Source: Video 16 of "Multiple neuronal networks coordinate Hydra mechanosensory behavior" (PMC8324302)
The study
The authors hold Hydra vulgaris in microfluidic chambers, press on them with a small air-driven valve, image calcium in neurons or muscle cells, and cut away body regions to test what each contributes to spontaneous and touch-evoked contractions.

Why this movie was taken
It is the unstimulated recording of a "body column" animal, in which both the head (hypostome and tentacles) and the foot (peduncle and basal disk) were cut off, leaving an open tube; resected animals were imaged 6-12 h after cutting. The transgenic animal expresses the calcium sensor GCaMP7b in endodermal epitheliomuscular cells (shown green to white, brighter when calcium rises). It is free to move in a chamber about 110 µm tall; no valve pressing ("No stim"). Wide-field imaging, about 16 frames per s; playback about 100x. Top: the animal, with a dashed blue square marking the region of interest (whole frame). Bottom: mean fluorescence of that region over time (blue); the grey vertical bar appears to mark the current time. No scale bar or clock; total duration not stated.

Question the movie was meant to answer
What spontaneous calcium activity and body movement occur in the body column alone, without head or foot?

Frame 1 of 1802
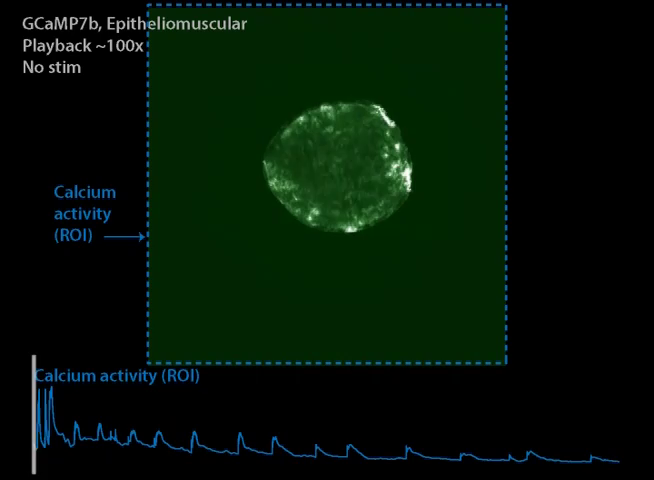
This piece of Hydra body column is a tube of two muscular epithelia separated by mesoglea, with a diffuse nerve net and no head or foot. In intact Hydra, ectodermal epitheliomuscular cells carry longitudinal myonemes that shorten the body, while endodermal cells carry circular ones that narrow it. Nerve-net activity, with gap junctions coupling the epithelial cells, can raise calcium across both layers together during a contraction. GCaMP7b here reports the endodermal layer. Since neurons are concentrated in the head and foot, removing both tests whether the column alone can still generate spontaneous activity, with no touch to trigger it.

At the start, the fragment is compact and nearly round rather than an elongated tube, so it is probably contracted, its cut ends drawn in during the hours since surgery. The endodermal cells are not firing in unison: GCaMP is dim over the centre and bright in scattered patches at the rim, with two especially bright stretches along one side. Those patches could be local calcium elevation or wounded tissue, though folded, thicker tissue seen edge-on would also look brighter. The time bar sits just before the first of three tall transients in the pre-drawn trace, so the tissue appears to be between synchronous events.

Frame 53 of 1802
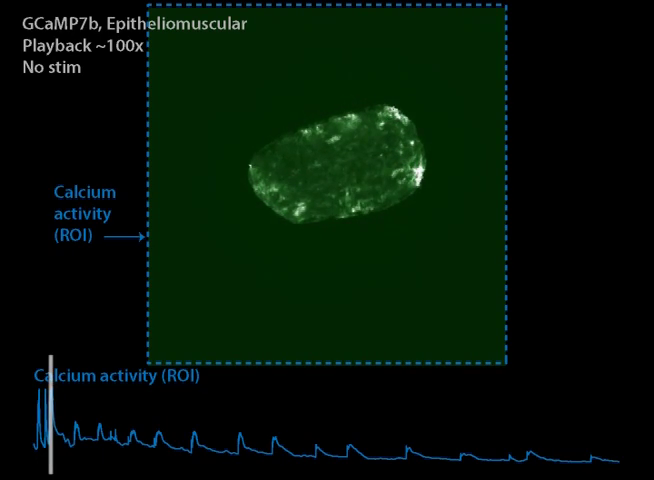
The body column is lengthening, which fits recovery from a contracted state. The nearly round fragment has become a narrower oval, about 25% longer along one axis, as its flanks draw in. In *Hydra* this shape change can come from relaxation of the ectodermal longitudinal myonemes, tension in the endodermal circular ones, or both. With its enclosed fluid squeezed along the axis, the tube would lengthen as it narrows. The column can therefore change shape without head or foot, though passive recoil could contribute.

No synchronous GCaMP rise accompanies the change: the centre stays dim throughout and the two bright stretches at one end persist. A small patch appears inside one flank late in the interval and remains, either a local calcium rise or tissue shifting as it stretches.

The time bar has swept to the third tall transient, yet the endoderm has not lit up once. The bar therefore does not mark the moment shown in the image, and the tissue is still quiet, between synchronous events.

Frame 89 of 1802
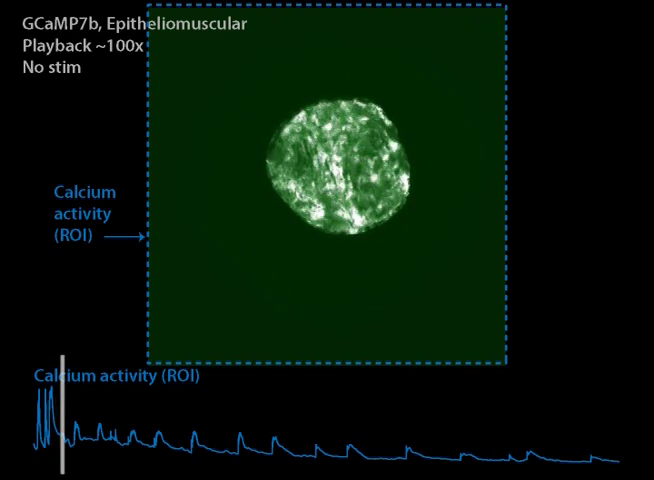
The headless, footless column now fires a spontaneous contraction: endodermal calcium rises across nearly the whole tissue and the tube shortens by about a quarter. It comes in two steps. A first pulse lights the previously dim centre while the fragment is still an oval, then dips slightly as the long axis begins to shorten. A second, much larger rise follows as the flanks bulge back to a near-round shape. By the end, calcium is falling while the shape stays round, so tissue crowding alone cannot explain the brightening.

Endodermal circular myonemes would narrow the tube, so the shortening probably reflects unlabelled ectodermal longitudinal muscle activated at the same time and overpowering them. Remaining body-column neurons probably trigger it: in other work a body-column motor circuit fires just before longitudinal contraction [PMC8144215]. Gap junctions may spread the activity, and epithelial pacemaking is not excluded. The brightest band crosses the former long axis, perhaps circular fibres or compressed folds.

The flash peaks after the time bar has passed the third tall transient, which again shows that bar and image are misaligned.

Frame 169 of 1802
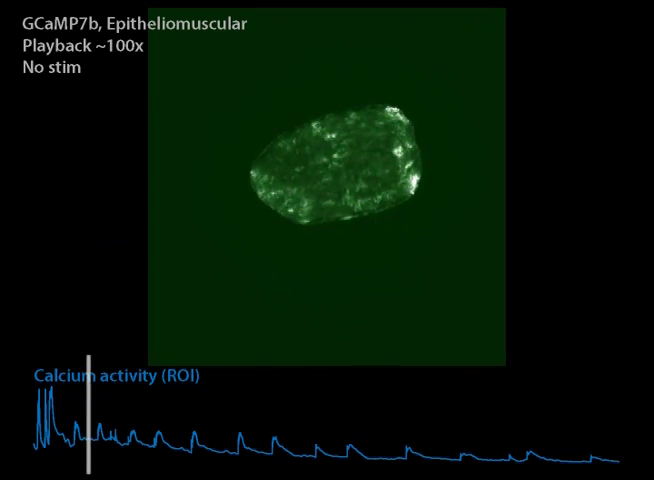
The body column is recovering from its contraction, with calcium clearing before the shape does. GCaMP drops sharply across the centre while the fragment is still broad, then the tube keeps lengthening slowly into an oval with one tapered and one blunt end. In *Hydra*, calcium removal would let the longitudinal myonemes relax, while elastic mesoglea and residual circular tone could draw the tube out again, so the lag is probably mechanical. The bright band crossing the long axis fades before most of the lengthening, favouring active endodermal cells over compressed folds.

Clearance is uneven: cells along one flank near the tapered end stay bright longer, then dim gradually, suggesting slower local recovery or weak continuing activity. The patches at the blunt end outlast the whole cycle, so they are more likely healing, folded or strongly expressing tissue.

The bar crosses the fourth transient without a tissue-wide flash, so I would not time events from the trace.

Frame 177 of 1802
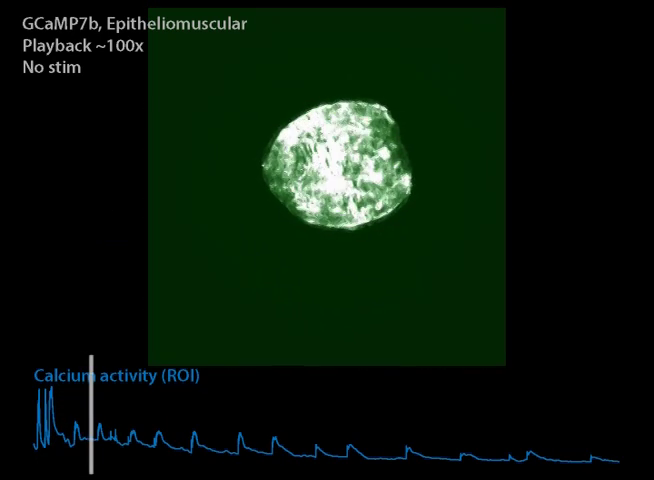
The body column fires a second tissue-wide contraction without touch, so the first was not a one-off: tissue lacking head and foot can repeatedly excite itself. GCaMP rises first across almost the whole endoderm while the fragment is still nearly its full oval length, then the tube shortens and widens as the signal climbs to a very bright level. No travelling front is resolved, which fits near-synchronous recruitment by the remaining nerve net, gap-junction spread, or both.

Shortening takes only a few frames, whereas the preceding re-extension was far slower. This asymmetry points to active muscle contraction followed by gradual mechanical recovery. Mid-column cells again respond most strongly, and fine streaks there run across the long axis, as expected for endodermal circular myonemes. The tube still shortens, so unlabelled ectodermal longitudinal muscle is probably driving the movement.

I therefore revise the timing: both flashes came about five times later than the bar crossed the first and second tall transients, so the bar seems to run about five times too fast along a longer record.

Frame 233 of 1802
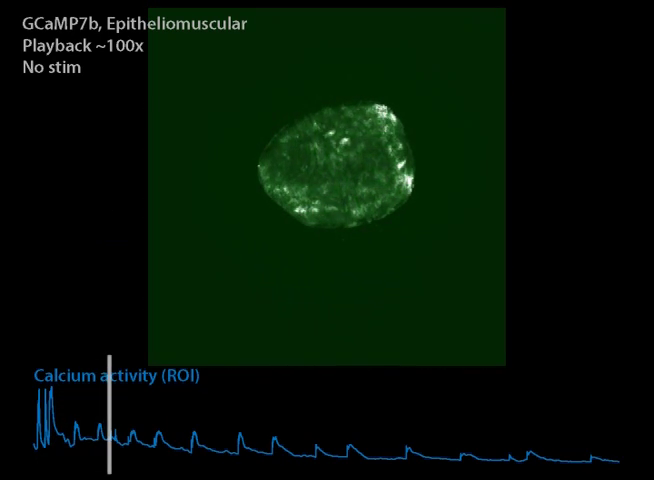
The body column is recovering from its second contraction in the same order as its first: calcium clears, then the shape follows. The tube shortens slightly further and bulges while GCaMP is still high, then stays nearly at its shortest as the signal falls sharply. Only afterward does it draw out into a tapered oval, slowing toward the end. Contractile force in the unlabelled longitudinal muscle probably decays more slowly than endodermal calcium, and elastic mesoglea and enclosed fluid then restore length, though residual circular tone could also help.

The mid-column streaks fade after most of the surrounding endoderm, fitting stronger activation or slower clearance in cells with circular myonemes. The flank near the tapered end again stays brighter, as do the blunt-end patches. This repetition favours a fixed local difference, such as reporter level, tissue thickness or healing, over a chance second burst there.

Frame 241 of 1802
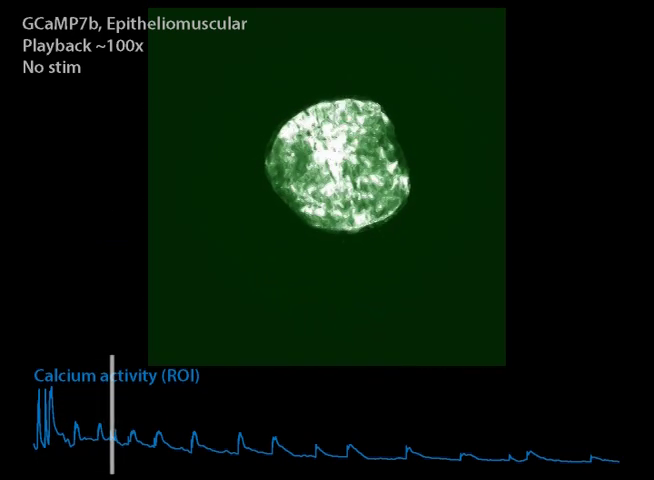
The body column fires a third contraction without touch, before it has drawn out into a long tube again, so it does not need full re-extension to become excitable. Endodermal GCaMP rises broadly while the fragment is still a tapered oval. Within a few frames the tube shortens modestly and bulges as the signal climbs steeply. This fits the same probable drive as before: remaining neurons, gap-junction coupling or both recruit the endoderm, while unlabelled ectodermal muscle shortens the tube.

Mid-column cells again form the brightest band. Two patches beside that band were already bright beforehand and stand out early in the rise. They could mark early-recruited cells, but strong reporter expression would look the same. The blunt-end patches gain far less than the mid-column, supporting a mostly fixed local difference there, although saturation could hide some of their rise.

The repeated flashes suggest a self-sustaining, perhaps irregular, pacemaker in the column, whether neuronal or epithelial. On the revised timing this is the third tall transient of the trace.

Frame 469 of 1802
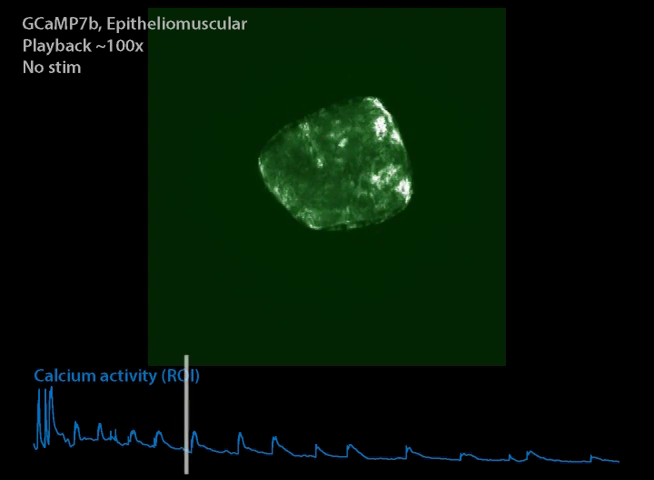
The body column completes its third contraction, the longest and brightest so far, and then enters a longer quiet recovery. Endodermal calcium climbs further and stays high for about 35 frames, strongest in the mid-column band, and the tube shortens until it is wider than it is long. The earlier flashes fell within a few frames of their peak, so this one probably reflects a longer train of excitation. GCaMP then falls sharply while the fragment stays short, and the tube re-extends slowly into a blunt wedge, again with calcium recovering before shape. It does not regain its earlier narrow oval, so some longitudinal tone or stiffness probably remains.

No further tissue-wide flash occurs. The lull would fit a pacemaker with irregular pauses, or reduced excitability after closely spaced contractions. Small groups of mid-column cells and areas inside the blunt end look bright late on, without recruiting the rest. These may be local calcium events, or tissue shifting as it relaxes.

The bright flank near the tapered end finally fades, so slow calcium clearance or lingering activity now fits better than my earlier idea of a fixed difference there.

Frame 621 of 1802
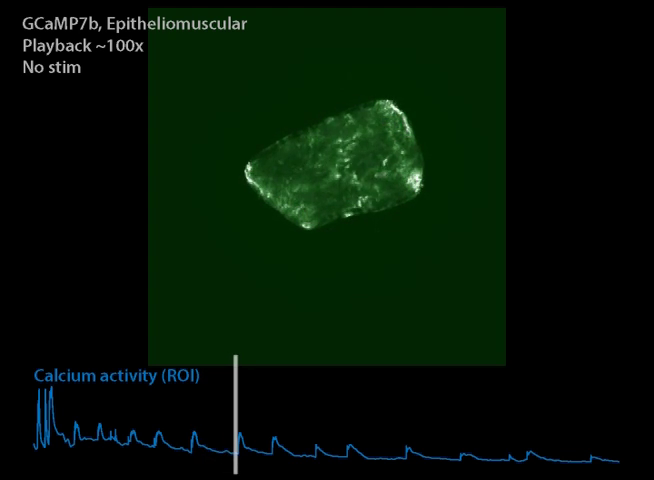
The body column keeps re-extending during the lull, so the longitudinal tone or stiffness I inferred after the third contraction was at least partly just slow recovery. The wedge lengthens steadily as its flanks draw in, and one flank becomes slightly concave. No tissue-wide GCaMP rise or shortening is seen, even as the bar crosses another transient.

Endodermal calcium instead looks local. Patches inside the blunt end soon disappear, which favours transient activity in small cell groups over fixed bright tissue; the rim patches persist and could still be healing or folded. The flank near the tapered end brightens again and then dims, so local renewed activity now fits better there than slow clearance alone.

Late on, the tapered tip brightens and scattered mid-column cells form a band across the long axis. These could be endodermal cells tensing circular myonemes and helping to narrow the tube. But the flank was already concave before the band appeared, so passive recoil or folding remains possible.

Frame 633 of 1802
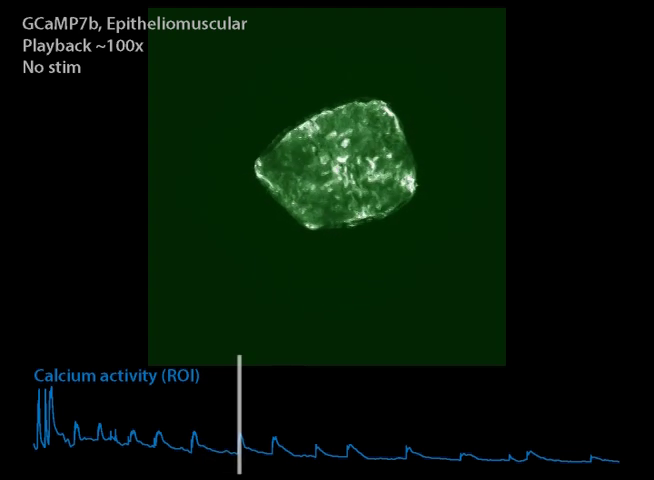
The lull ends as the body column contracts again without touch, this time in at least two steps. GCaMP first rises through much of the endoderm, strongest in the mid-column cells that were already faintly bright, then partly falls as the tapered end pulls in. A second, stronger rise brings further shortening, and the concave flank fills out; the tube has lost about 13% of its length by the end. Calcium is not cleared between steps and the tube does not re-extend, so shortening accumulates. In intact *Hydra*, contraction bursts are trains of pulses; these two steps probably come from a similar rhythmic drive that survives without head or foot.

The response remains patchy, with individual mid-column cells standing out. The band I linked to narrowing may therefore have been early or more excitable cells, though stronger reporter expression also fits.

On the revised timing this is the fourth main transient; the bar's meeting another transient at the same moment is a coincidence.

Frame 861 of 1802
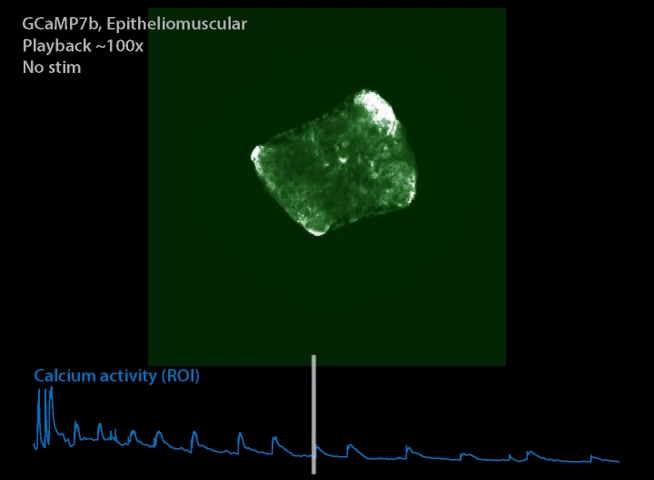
The body column finishes its contraction, and endodermal calcium then shifts from mid-column to the ends. GCaMP stays high for about 50 frames with several ripples, as expected for a train of pulses, strongest in the mid-column band as the fragment shortens, then clears there while the tissue stays broad. Re-extension is slow and incomplete, with the flanks only gradually straightening and turning slightly concave.

Meanwhile, one corner of the blunt end brightens as the centre dims and stays intense long afterwards; the opposite end's corners brighten later and more weakly. The growth and persistence of this signal suggest sustained local activity rather than a brief pulse, perhaps in endoderm closing or remodelling the cut ends. Thicker folded tissue at the corners could also contribute. My view that the blunt-end patches were mostly fixed now looks too simple.

The tapered end has widened into an edge, so the four corners are probably the margins of the tube's two flattened ends. The fragment's outline also grows by about 2% as it re-extends, perhaps because fluid is collecting inside or the tissue is flattening.

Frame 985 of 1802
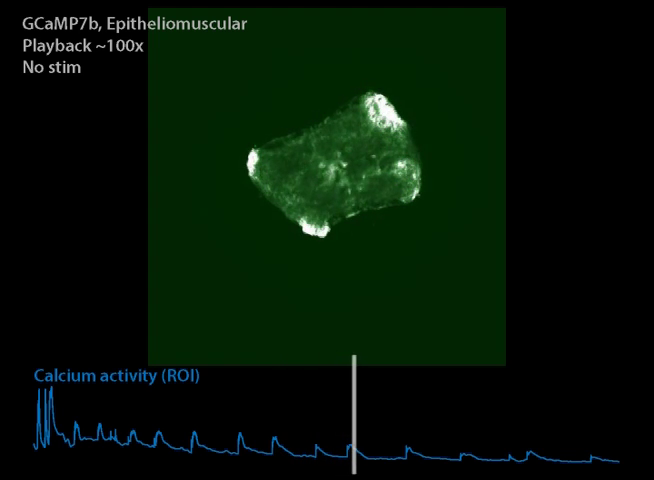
The body column stays in its quiet phase while sustained GCaMP signal builds at its ends, so activity there appears separable from the tissue-wide contraction pulses. At the formerly tapered end, both corners progress from thin bright rims to compact, saturated knobs, catching up with the blunt-end corner that was already intense. The gradual, one-way rise fits lasting endodermal calcium elevation, probably where cut margins are closing or remodelling. But the knobs also change shape, so local folding or thickening could account for part of the brightening.

The fragment keeps re-extending slowly, by about 8%, as its flanks become more concave, and comes close to the length it had before the last contraction. With the mid-column dim for most of this time, a strong band of circular muscle activity is not needed to explain the narrowing; elastic recoil or pulling at the corners may suffice.

Late on, small mid-column groups and a patch inside the other blunt-end corner brighten without shortening the tube. No tissue-wide flash occurs, so these local groups do not recruit the column here.

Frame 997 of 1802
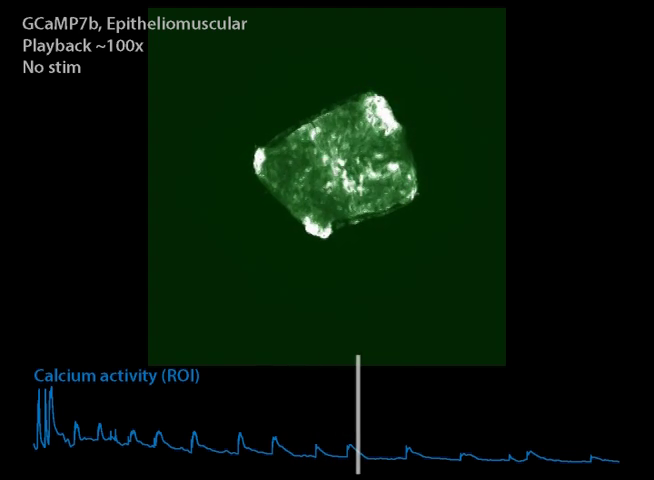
The body column ends its quiet phase with another untouched contraction, weaker and patchier than the first three. Endodermal GCaMP rises diffusely through the mid-column while the flanks are still slightly concave, eases briefly, then rises more strongly in many separate mid-column cells. The tube shortens by about a tenth as the flanks straighten and fill out. This is a stepped response like the previous contraction, so the column again seems driven by a train of pulses.

The groups already faintly bright before the event become the strongest responders, so what I called activity without shortening may have been its lead-in. They are probably more excitable cells, or cells with more sensor. Tissue near the formerly tapered end responds less, suggesting uneven recruitment through the remaining nerve net or gap junctions. Fatigue could explain the weaker flash, but so could bleaching.

The corner knobs barely change, consistent with a separate sustained signal, although saturation could hide a rise. On the revised timing this is the fifth main transient.

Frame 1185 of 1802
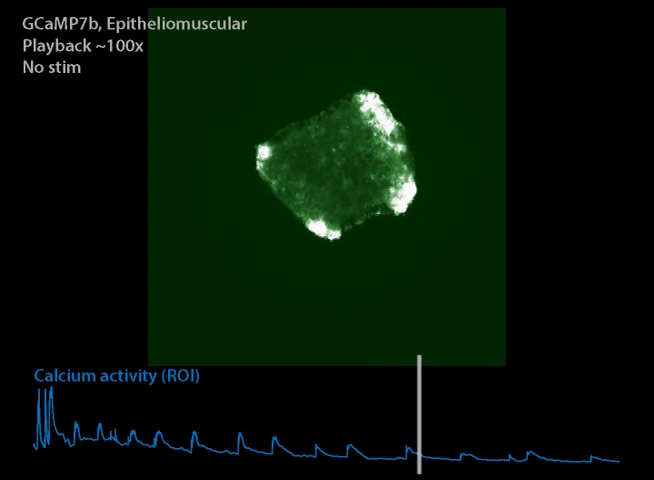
The body column finishes its weak contraction, then returns to quiet while its last corner joins the sustained activity at the cut ends. Mid-column calcium first peaks as streaks running across the long axis, as expected for endodermal circular myonemes, then clears quickly. The tube shortens further, to about four-fifths of its length before the event, and then regains less than half of that loss, one flank turning concave.

Meanwhile the second blunt-end corner brightens as a diffuse patch of separate cells, then gathers into a compact, saturated knob. That order suggests endodermal cells activate before the margin tightens, probably while closing or remodelling the wound, though folding may concentrate the signal. A few mid-column cells light up briefly without recruiting the rest, so local activity need not lead to contraction.

The five contractions so far match the first five main transients in order, relative spacing and broadly falling size, which supports a bar running about five times too fast.

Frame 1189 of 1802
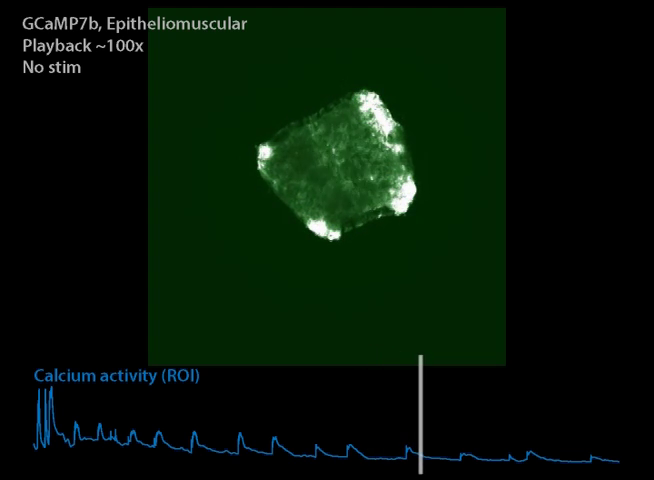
The quiet body column begins another diffuse calcium rise without touch, most likely the opening of a weak excitation. Over these few frames, endodermal GCaMP increases modestly through the mid-column and toward the blunt end, resolving into many small cell groups, while tissue nearer the formerly tapered end stays dimmer. Such broad onset fits weak recruitment through the surviving nerve net, gap junctions or both, rather than one cell group firing alone. The same uneven recruitment appeared in the previous contraction.

The tube has barely shortened, and the flank stays concave. Calcium may be leading shape again, or the drive may be too weak to contract the longitudinal muscle appreciably. Because the outline is nearly unchanged, tissue crowding is an unlikely cause. The corner knobs stay saturated, so any change there is hidden.

The event falls near the small spikes after the fifth main transient if the bar runs about five times too fast, which supports that revised timing.

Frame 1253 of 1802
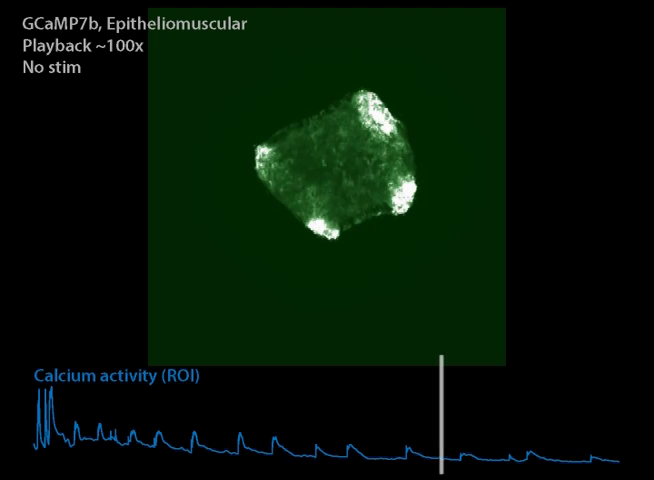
The weak excitation proves to be a small contraction: the headless, footless column shortens by about 6% and then recovers. Calcium leads shape again, since GCaMP is already past its peak while the tube is still shortening and widening. GCaMP evens out as the dimmer tissue near the formerly tapered end brightens a little, then fades slowly. The concave flank straightens partly, and is clearly concave again by the end, when the tube is back at its earlier length. A single brief pulse probably recruits the unlabelled longitudinal muscle only briefly, so the shortening is much smaller than in the stepped contractions.

The corner knobs also begin to change. In most of them the solid signal breaks into separate bright cells with darker gaps, and the strip extending from one blunt-end corner toward the other fades; the last corner to light up stays nearly solid. The sustained calcium there is probably easing unevenly from cell to cell, although loosening folds could contribute. A faint diffuse glow persists just inside the formerly tapered end's corners, suggesting that local activity there outlasts the tissue-wide rise.

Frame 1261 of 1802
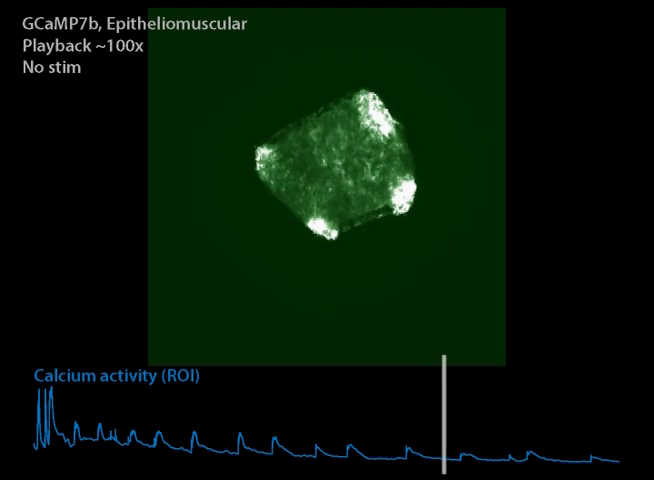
The body column fires a second brief pulse soon after the first, so its remaining excitable tissue keeps producing single events. GCaMP rises quickly across the mid-column and toward the blunt end, more than doubling in the mid-column and nearly matching the level early in the fifth contraction, and is already fading by the end. The pulse is therefore brief more than weak. A few mid-column cells flare most strongly in a short streak across the long axis, as expected for endodermal circular myonemes. Tissue near the formerly tapered end lags or responds less, repeating the earlier uneven recruitment.

The flank stays concave and the tube has shortened by only about 2% by the end, but it is still shortening as calcium falls. Crowding cannot explain the rise, because the rise came first. Nerve-net drive or gap-junction spread probably recruits some longitudinal muscle again, but ectodermal activity is unlabelled and unknown. The bright streak fades faster than the diffuse glow, suggesting a brief burst in these cells.

The corner knobs scarcely respond, though saturation could hide a rise. The two brief pulses match the pair of small spikes after the fifth transient, strengthening the revised timing.

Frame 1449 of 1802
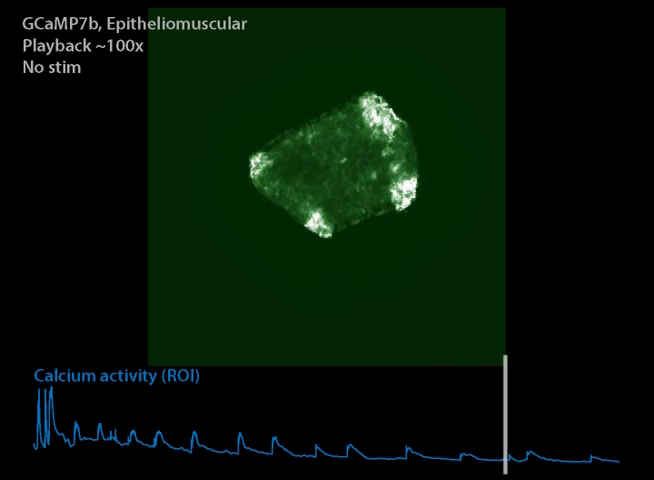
The body column briefly finishes shortening after the second pulse, then returns to quiet and draws out. The tube first loses a little more length, making the total about 5%, as calcium clears from the mid-column; then it lengthens by about 12% over the rest of the interval. It ends longer than before either brief pulse, so recovery from the fifth contraction is probably still continuing underneath them. No further tissue-wide rise is evident and one flank stays concave, which fits slow relaxation and elastic recoil better than a new bout of circular-muscle tension.

The sustained activity at the cut ends keeps easing. The knobs at the formerly tapered end shrink from solid, saturated masses to clusters of separate bright cells, and the larger blunt-end knob grows patchier. Cells there are probably lowering calcium at different rates, though unfolding or bleaching could contribute.

Inside the blunt end, small cell groups between the two corners brighten partway through, weaken and are bright again at the end, without recruiting the column. This looks like intermittent local firing, possibly a lead-in to another contraction, as similar groups were before the fifth.

